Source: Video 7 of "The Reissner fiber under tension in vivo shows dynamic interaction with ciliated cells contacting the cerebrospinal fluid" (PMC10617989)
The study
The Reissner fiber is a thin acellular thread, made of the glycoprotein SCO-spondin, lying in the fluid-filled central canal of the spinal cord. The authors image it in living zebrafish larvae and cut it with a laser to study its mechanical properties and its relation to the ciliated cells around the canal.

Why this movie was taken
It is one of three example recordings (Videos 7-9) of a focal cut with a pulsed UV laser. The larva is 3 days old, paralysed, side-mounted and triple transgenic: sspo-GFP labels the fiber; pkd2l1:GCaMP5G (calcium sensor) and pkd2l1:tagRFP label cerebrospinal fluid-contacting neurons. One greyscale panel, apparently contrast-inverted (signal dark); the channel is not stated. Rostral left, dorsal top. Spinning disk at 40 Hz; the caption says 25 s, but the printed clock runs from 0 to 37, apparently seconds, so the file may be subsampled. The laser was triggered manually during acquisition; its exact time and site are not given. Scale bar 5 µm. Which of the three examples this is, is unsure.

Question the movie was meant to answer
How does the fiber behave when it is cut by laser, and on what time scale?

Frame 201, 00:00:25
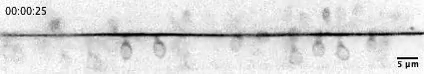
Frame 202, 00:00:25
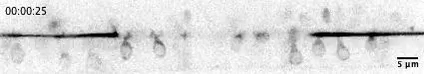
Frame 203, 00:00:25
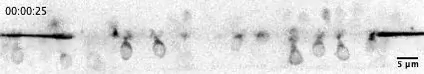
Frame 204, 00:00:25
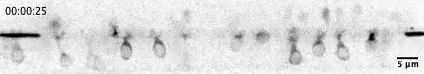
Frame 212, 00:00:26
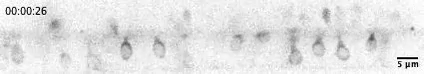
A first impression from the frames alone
One shared, mainly ventral, calcium-like rise when fiber tension is released. Seen: ventral somata, necks and apical caps strengthen together within about three frames of the cut (notes: about 20 to 80%) and fade over a few printed seconds, without moving. Cells whose fiber has not yet retracted past them also rise, while most dorsal cells barely change. Inference: sudden sliding or loss of axial tension could act on many cells at once, without the stump end reaching each one. The ventral bias is notable because the dorsolateral cells are the ones usually linked to curvature sensing. Alternatives are UV or shock-wave effects, electrical or synaptic coupling among ventral cells, or a pressure pulse in the fluid.

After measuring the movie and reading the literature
Snapping a spinal thread makes neurons flash together
In one larval zebrafish, when the taut thread in the spinal canal was cut and sprang away, eight of eleven nerve cells below it brightened within a quarter of a second as if calcium had entered them, while similar cuts in two other larvae, whose threads moved slowly or stuck, gave no such shared flash.

The cause of what follows is untested: no off-target shot, fiberless larva, red-channel ratio or channel mutant is available, and the positive case is one larva.

The Reissner fiber runs past neurons that dip a sensory tuft into the spinal canal. The paper cut it to learn how it recoils. The larvae also carried a calcium reporter, so the movie records what those neurons did at the cut, which the paper does not analyse.

The observation holds. Eight of eleven ventral cell bodies step up beyond anything each did before, one of them only marginally; never more than one did so at once earlier. All eight are up by the second frame after the cut, about 0.25 s, and recovery takes 1.1-1.3 s in the seven fitted. Tissue does not shift and empty strips do not follow. The rise is 34-54% in five cells, near 100% in one and near 200% in two dim ones.

Two rostral cells, about 38 and 49 um from the shot, rise while fiber still slides past them, so the cut end need not reach a cell. Nor does the response decline with distance, as direct laser damage predicts; the soma nearest the shot is silent. That silence also counts against a simple mechanical rule, since the fiber snapped past it too.

Videos 8 and 9 are imperfect natural controls. Both show the laser flash; their fibers retract slowly or are held. None of 22 cells rises at once. In Video 9 one neighbour of the shot lights up strongly after a delay, as in local injury, without spreading.

The best reading is mechanical: rapid sliding, or the flow it drags, opens channels in the apical tufts. Spots along the canal fade sooner than the cell bodies in four of four usable pairs, though fiber remnants could add to them. Tension loss is not separated from sliding or flow. A stronger shot, or shared input among ventral cells, remains possible; three of them swell slowly and partly together before the cut.

The ventral bias is weak as biology. One of ten dorsal regions responds, one with a spot at the canal, and an out-of-focus ventral cell is silent. The authors found dorsal cells harder to image.

The paper reports lower activity after ablation, from separate recordings, and no acute transient. These neurons are known to respond to bending and pressure through Pkd2l1, ventral activity to depend on the fiber, and ventral cells to respond to longitudinal contraction. The result is expected in kind; what is left as new is the direct response to the cut. The authors' recordings from 74 fish could test it: plot calcium rise against retraction speed.

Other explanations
1. UV light, heat or shock wave acting directly on cells, about 15%. For: onset tied to the shot. Against: no decline with distance and nearest soma silent; in two other larvae the shot affected only its own site. Shot energy could differ.
2. Pressure or flow pulse made by the shot itself (bubble), about 10%. For: shared along the canal. Against: absent in Videos 8 and 9. Flow dragged by the fiber is counted in the main reading.
3. Electrical or synaptic spread among ventral cells, or one common or reflex input, about 15%. For: synchrony, ventral predominance, and slow partly shared swells in three ventral cells before the cut (a check plot). Against: never more than one abrupt rise at a time before the cut; the >300% rise in Video 9 did not spread.
4. Optical artefact (fiber glare, refocus, gain step), about 5%. Against: sub-pixel stability, control strips, many unaffected cells, exponential recovery.
Ventral bias: dorsal cells may lie lateral, out of contact or out of focus. Out-of-focus ventral x94 is silent and the one responding dorsal ROI has an apical spot at the canal, so contact or focus explains the bias as well as subtype does.

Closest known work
Nearest: PMC10617989 (opened): same larvae and cuts; reduced spontaneous CSF-cN activity after ablation and a proposed contact or shear coupling. Left as new: the transient at the moment of the cut, which has the opposite sign to the later decrease.
PMC4786674, Bohm 2016 (opened passages): calcium responses to bending through Pkd2l1; ventral cells respond, but less than ipsilateral dorsal ones. Differs: bending, not a fiber cut; opposite dorsoventral weighting.
PMC6143598, Sternberg 2018 (opened passages): isolated CSF-cNs open Pkd2l1 under pressure; ventral embryonic cells spontaneously active.
PMC7591253, Cantaut-Belarif 2020 (opened passages): the fiber is needed for spontaneous transients in ventral, not dorsal, embryonic CSF-cNs. Differs: chronic loss.
PMC6493769, Desban 2019 (opened passages): apical extension size tunes the bending response.
PMC5428266, Djenoune 2017 (opened passages): states that dorsal cells respond to lateral bending and ventral cells to longitudinal contraction, which makes a ventral response to axial recoil less surprising.
PMC10073078 (opened passages): cites the fiber/CSF-cN sensory system; no fiber cut in the passages read.
Orts-Del'Immagine 2020 (Curr Biol): not found or opened; known here only as cited: CSF-cNs need the fiber to sense curvature.
9 searches found no paper describing a synchronous calcium transient when the fiber is cut.

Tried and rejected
Fiber glare or display step: empty soma-level strips do not follow the cells; the small glare beside the stump was removed by local background. Focus or movement: at most 0.1-0.15 px around the cut. Coincidence of spontaneous abrupt events: at most one at a time before the cut. Stump end striking each cell: two rostral cells rise first. Distance-dependent UV damage: no decline. Travelling wave: not testable; frame-202 fractions depend on background choice. Ventral subtype selectivity: not separable from focus and canal contact; the sharpness measure was too noisy to decide. Not run: the step test of a check on Videos 8-9; their z-scores and dF/F from a check were used. Absolute retraction speed: not pursued, as arrows and scale bar in Fig. 3A disagree.

